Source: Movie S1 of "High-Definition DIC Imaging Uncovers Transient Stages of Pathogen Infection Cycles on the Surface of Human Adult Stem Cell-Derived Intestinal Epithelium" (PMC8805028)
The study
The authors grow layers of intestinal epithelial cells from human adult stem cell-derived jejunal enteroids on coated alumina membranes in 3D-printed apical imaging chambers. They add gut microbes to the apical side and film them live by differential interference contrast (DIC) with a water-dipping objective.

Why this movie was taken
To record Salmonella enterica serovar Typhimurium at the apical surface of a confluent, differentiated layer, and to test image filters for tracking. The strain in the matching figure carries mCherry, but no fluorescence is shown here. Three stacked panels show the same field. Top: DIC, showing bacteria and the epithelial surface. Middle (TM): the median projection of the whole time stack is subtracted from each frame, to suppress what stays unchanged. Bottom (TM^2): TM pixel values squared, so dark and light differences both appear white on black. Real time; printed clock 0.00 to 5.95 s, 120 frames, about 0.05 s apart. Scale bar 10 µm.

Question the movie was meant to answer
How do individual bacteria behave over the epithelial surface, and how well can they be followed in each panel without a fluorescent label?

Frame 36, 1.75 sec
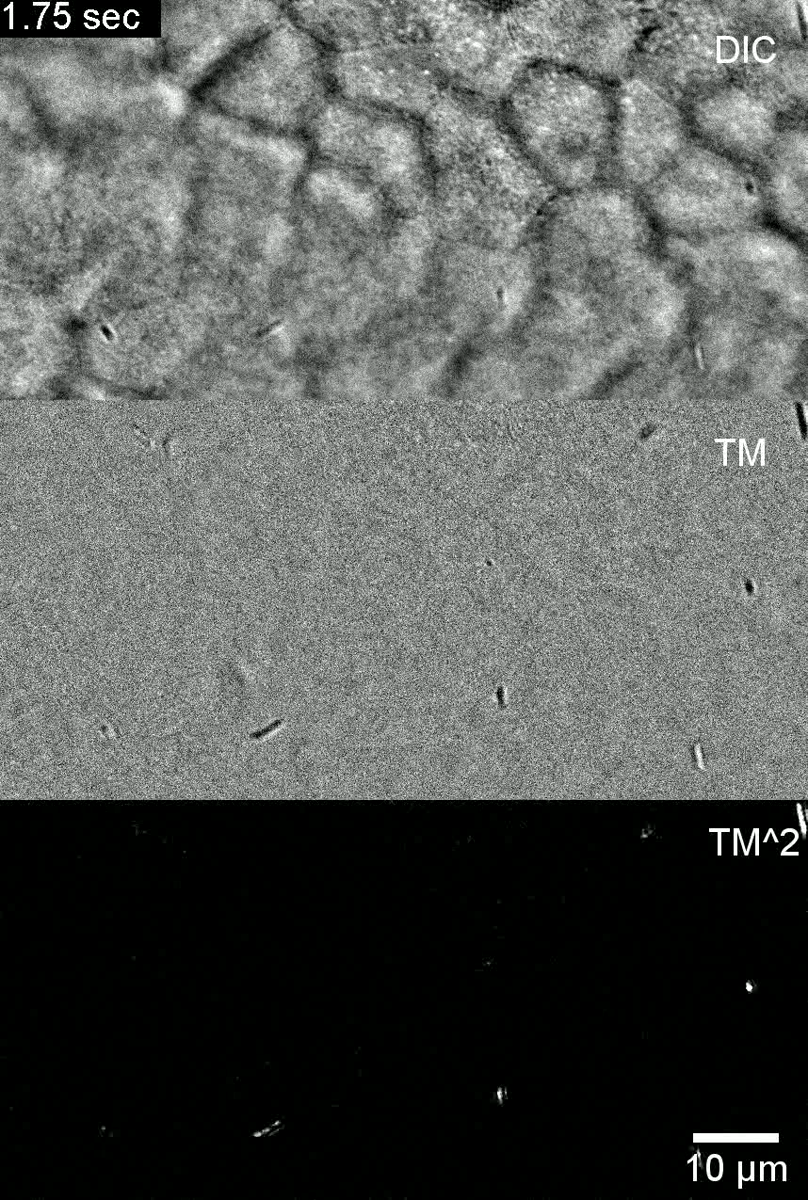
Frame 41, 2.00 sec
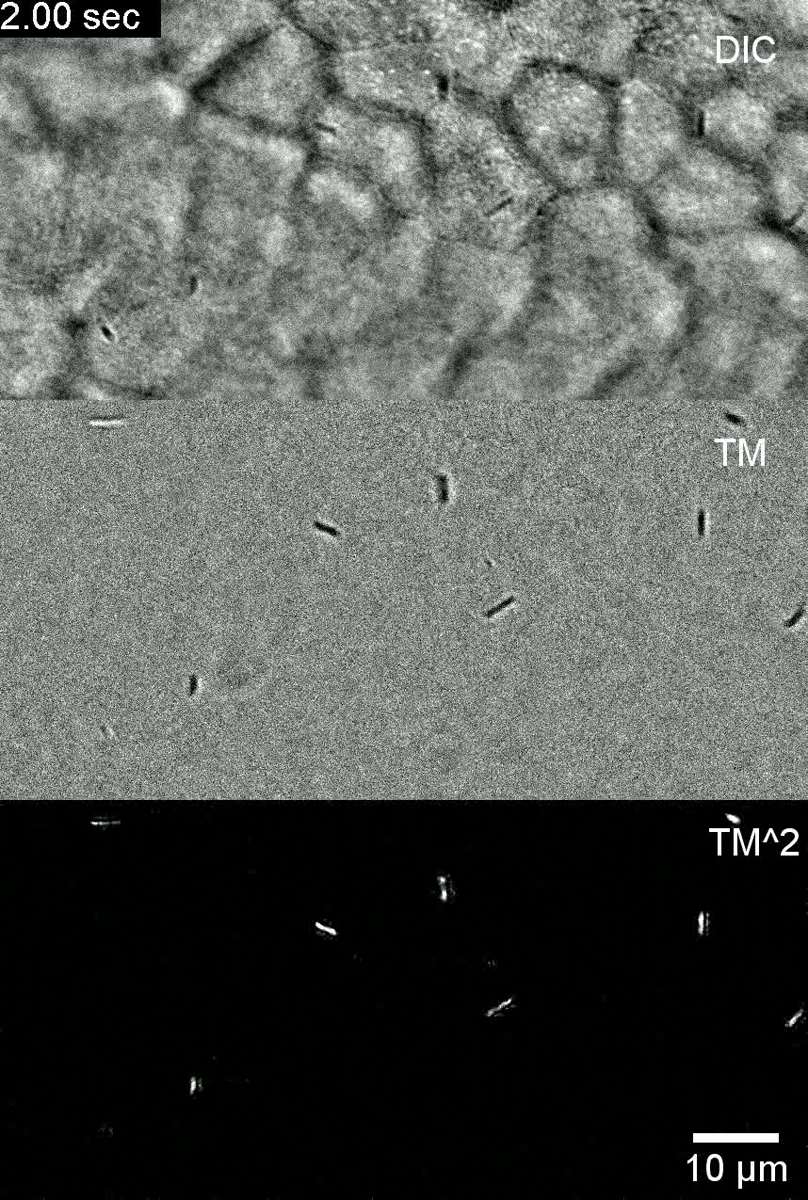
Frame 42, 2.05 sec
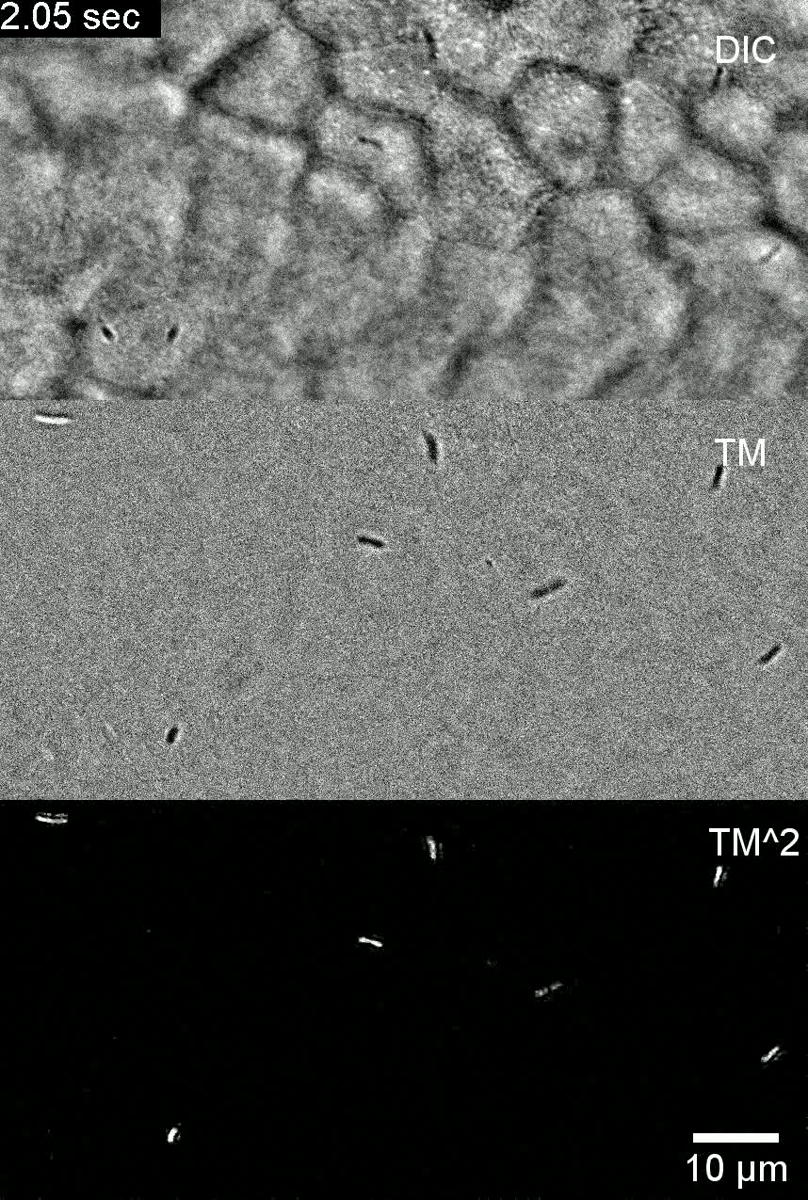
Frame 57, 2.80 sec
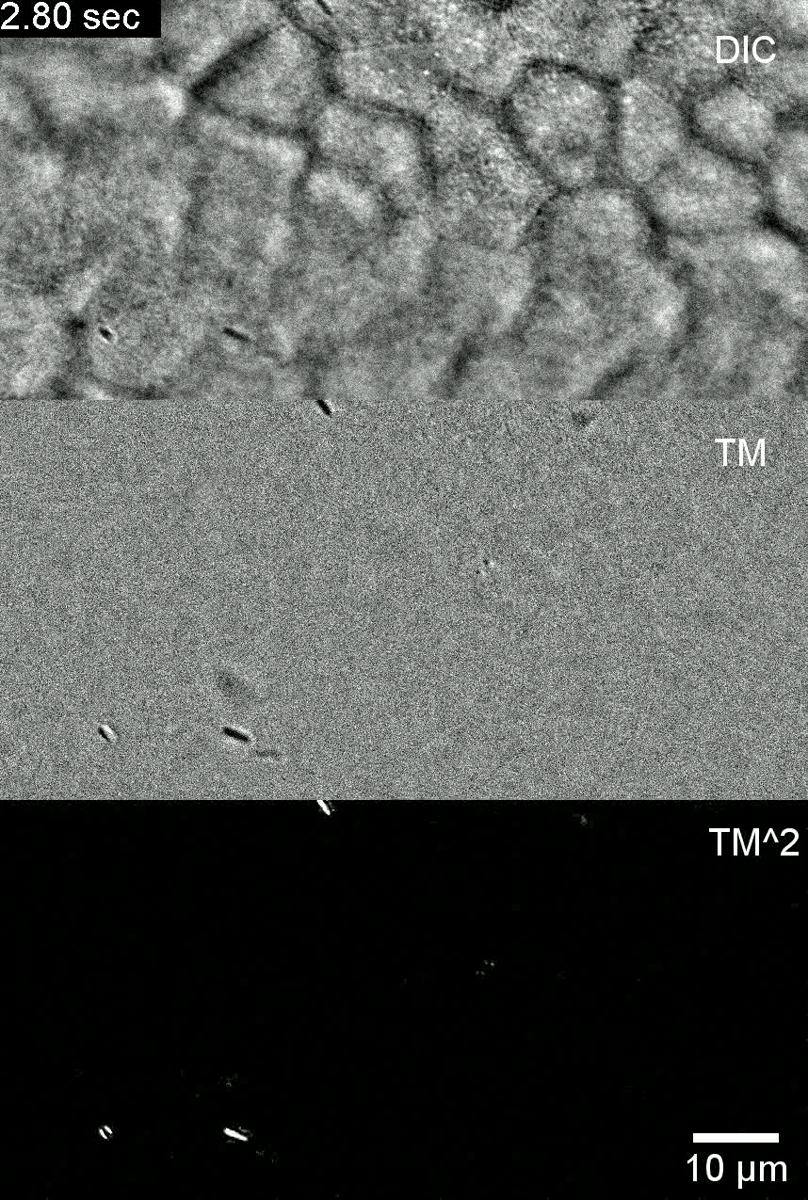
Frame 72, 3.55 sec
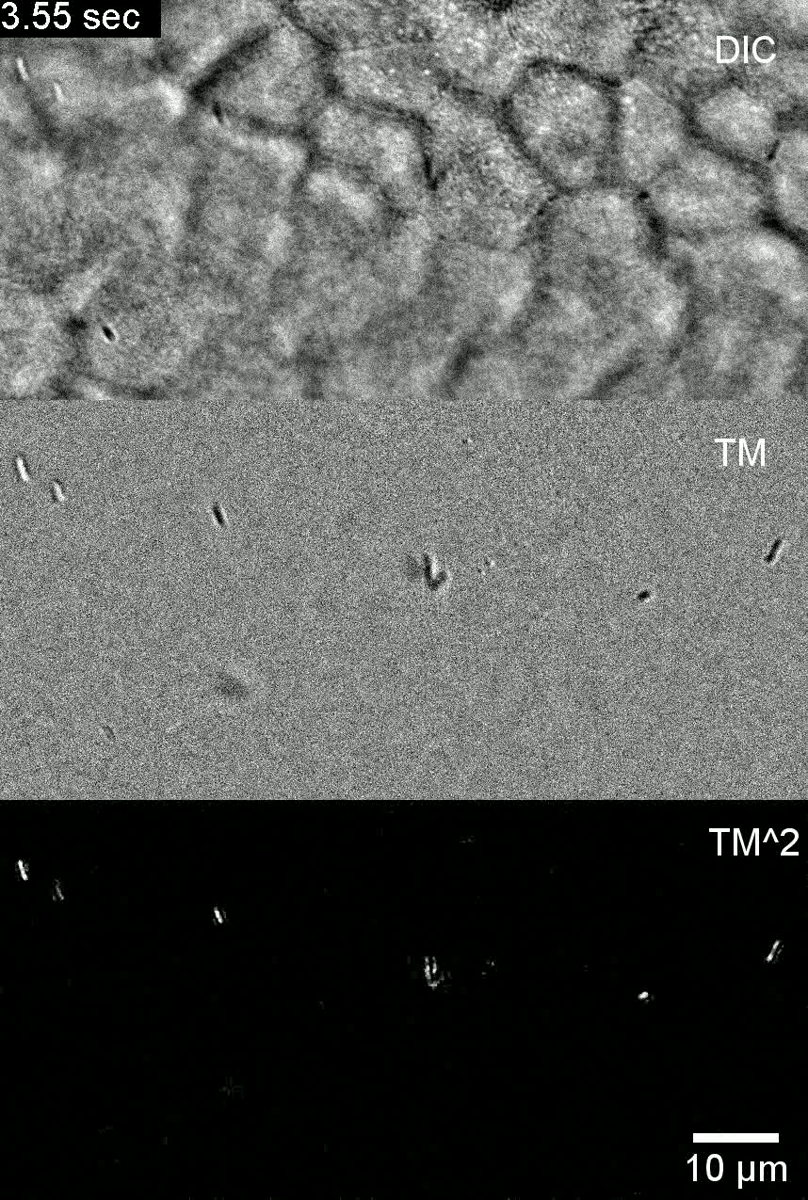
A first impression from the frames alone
Held Salmonella is displaced about a micrometre by a passing swimmer and recoils within one frame. Seen: at 2.65-2.70 s a swimmer at about 100 µm/s brushes past, the held rod shifts about 1.3 µm and turns about 40°, and by 2.75 s it is back. Inference: the bond is elastic or hinged (a flagellum, fimbria, pole or mucus strand) rather than rigid docking. The accidental push acts as a mechanical test of an early attachment on human epithelium. The overlap of two bodies could bias the measured displacement.

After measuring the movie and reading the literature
Attached Salmonella is knocked aside and returns
In one movie, one Salmonella cell held on human gut cells was found about a micrometre out of place in a single frame as another bacterium swam through its position, and was back by the next frame, as a flexible anchor would allow, though the anchor itself was not seen.

A Salmonella that stays in place on a human enterocyte could be docked rigidly or held flexibly. Movie S1 contains one accidental push of one such rod. No test of cause or mechanism is possible from it.

The observation is real. In frame 54 a swimmer reaches the held rod; in frame 55 the rod lies 1.2-1.4 µm away, turned about 40°; in frame 56 it is back. Frame noise is about 0.09 µm per axis. Overlap does not explain it: rod and swimmer are separate in frame 55 and the rod's usual site has background brightness. The tissue does not move, and the rod moves roughly along the swimmer's course.

Only one of three close passes gave a large shift. After the passes at frames 29 and 92 the shifts were 0.3-0.4 µm; one may be halo bias, the other was sideways and relaxed over several frames. Slow drift in frames 113-116 reaches a similar size. The causal claim therefore rests on frame 55.

Frame 45, missed by the first reader, counts both ways. With no neighbour detectable, the rod swings 35-38° about a point towards its lower-right end and mostly returns by the next frame. This supports off-centre attachment, but shows that the rod also turns by thermal motion or its own flagella. The push is not a clean mechanical test, and one displaced frame cannot separate elastic recoil from active return. In frame 55 the supposedly held end also shifted about 0.7 µm, which counts against a fixed hinge: the connection has slack or stretch, or the surface beneath it yields.

A flexible, off-centre attachment of this rod is the best reading (about 70%, inferred). Its material is unknown, and docking on yielding microvilli remains possible. A second held rod could not be measured.

Timing needs care. Swimmers have a median of 105 µm/s by the printed clock, against the paper's mean of 39. The scale bar fits the camera pixel, so the clock is the likelier fault, and one frame may mean up to about 0.13 s.

In the passages and figures examined, the paper reports lingering from 15 s imaging but no subsecond motion of held bacteria. The other movies cannot test it. Displacement and return on compliant tethers is known: E. coli on type 1 pili under flow move micrometres and come back (PMC3683016). What is left as new is the setting, from one bacterium and one clear push. It is a reason for faster imaging, not evidence for a mechanism.

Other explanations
1. Overlap or DIC halo mimics movement. Against: two separate bodies, original site at background, two centroid methods agree. About 3%.
2. Identity swap (swimmer sticks, held rod leaves). For: only one frame records it. Against: continuous swimmer path, same place, angle and length afterwards. About 3%.
3. Coincidental self-driven swing. For: frame 45 swings a similar angle with no neighbour. Against: frame 55 moves the centroid three times as far, at the moment of passage and roughly in its direction. About 10%.
4. Return by the rod's own flagella or diffusion on a slack tether, rather than elastic recoil. For: the spontaneous swing. Not separable with one displaced frame; about even with recoil.
5. Rigid docking onto yielding microvilli or membrane. For: the near end itself shifts. Against: the rod pivots 38° in frame 45. About 20%. Rigid docking to an unyielding spot is excluded for this rod.
6. Stage or tissue movement. Against: field shift at most 0.15 px. Under 1%.

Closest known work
PMC3683016 (opened), nearest: E. coli attached by type 1 pili move up to about 4.5 µm under flow and return near their original position. Same: displacement and return on a compliant attachment. Different: species, coated surface, flow as force, return over seconds. Left as new: one Salmonella on human enteroid epithelium, displaced as a neighbour passes.
PMC5491521 (opened): adhering cocci jitter about a fixed position on reversible tethers, mostly tens of nm, on glass; no collisions in the passages read.
PMC3406100 (opened): Salmonella on HeLa; near-surface swimming, stopping, reversible binding, docking. No displacement of held cells in the passages read.
PMC9325389 (opened): collisions with debris and surface height alter swimmers' paths; displacement of attached cells not found in the passages read.
PMC8805028 (source, opened): stable lingering, no subsecond motion of held cells found.
PMC6855561, PMC4256016 (abstracts only): Pseudomonas attachment by its flagellum; yielding elastic tethers in E. coli.

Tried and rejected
Overlap bias: rejected. Fixed-pole hinge in frame 55: came out against. Stage jump: rejected. Second held rod (near 148,299 px, from frame 98) as control: segmentation merged with passing bodies, so unusable; it is neither support nor refutation. Angle autocorrelation (0.18 at lag 1) does not separate active from thermal wobble. Two-lobe angles were unstable and not used. The rod also drifts slowly: frames 113-116 sit 0.28-0.42 µm from the global median with other bodies no nearer than 31 px at 115-116, so shifts of 0.3-0.4 µm alone are weak evidence for a push.

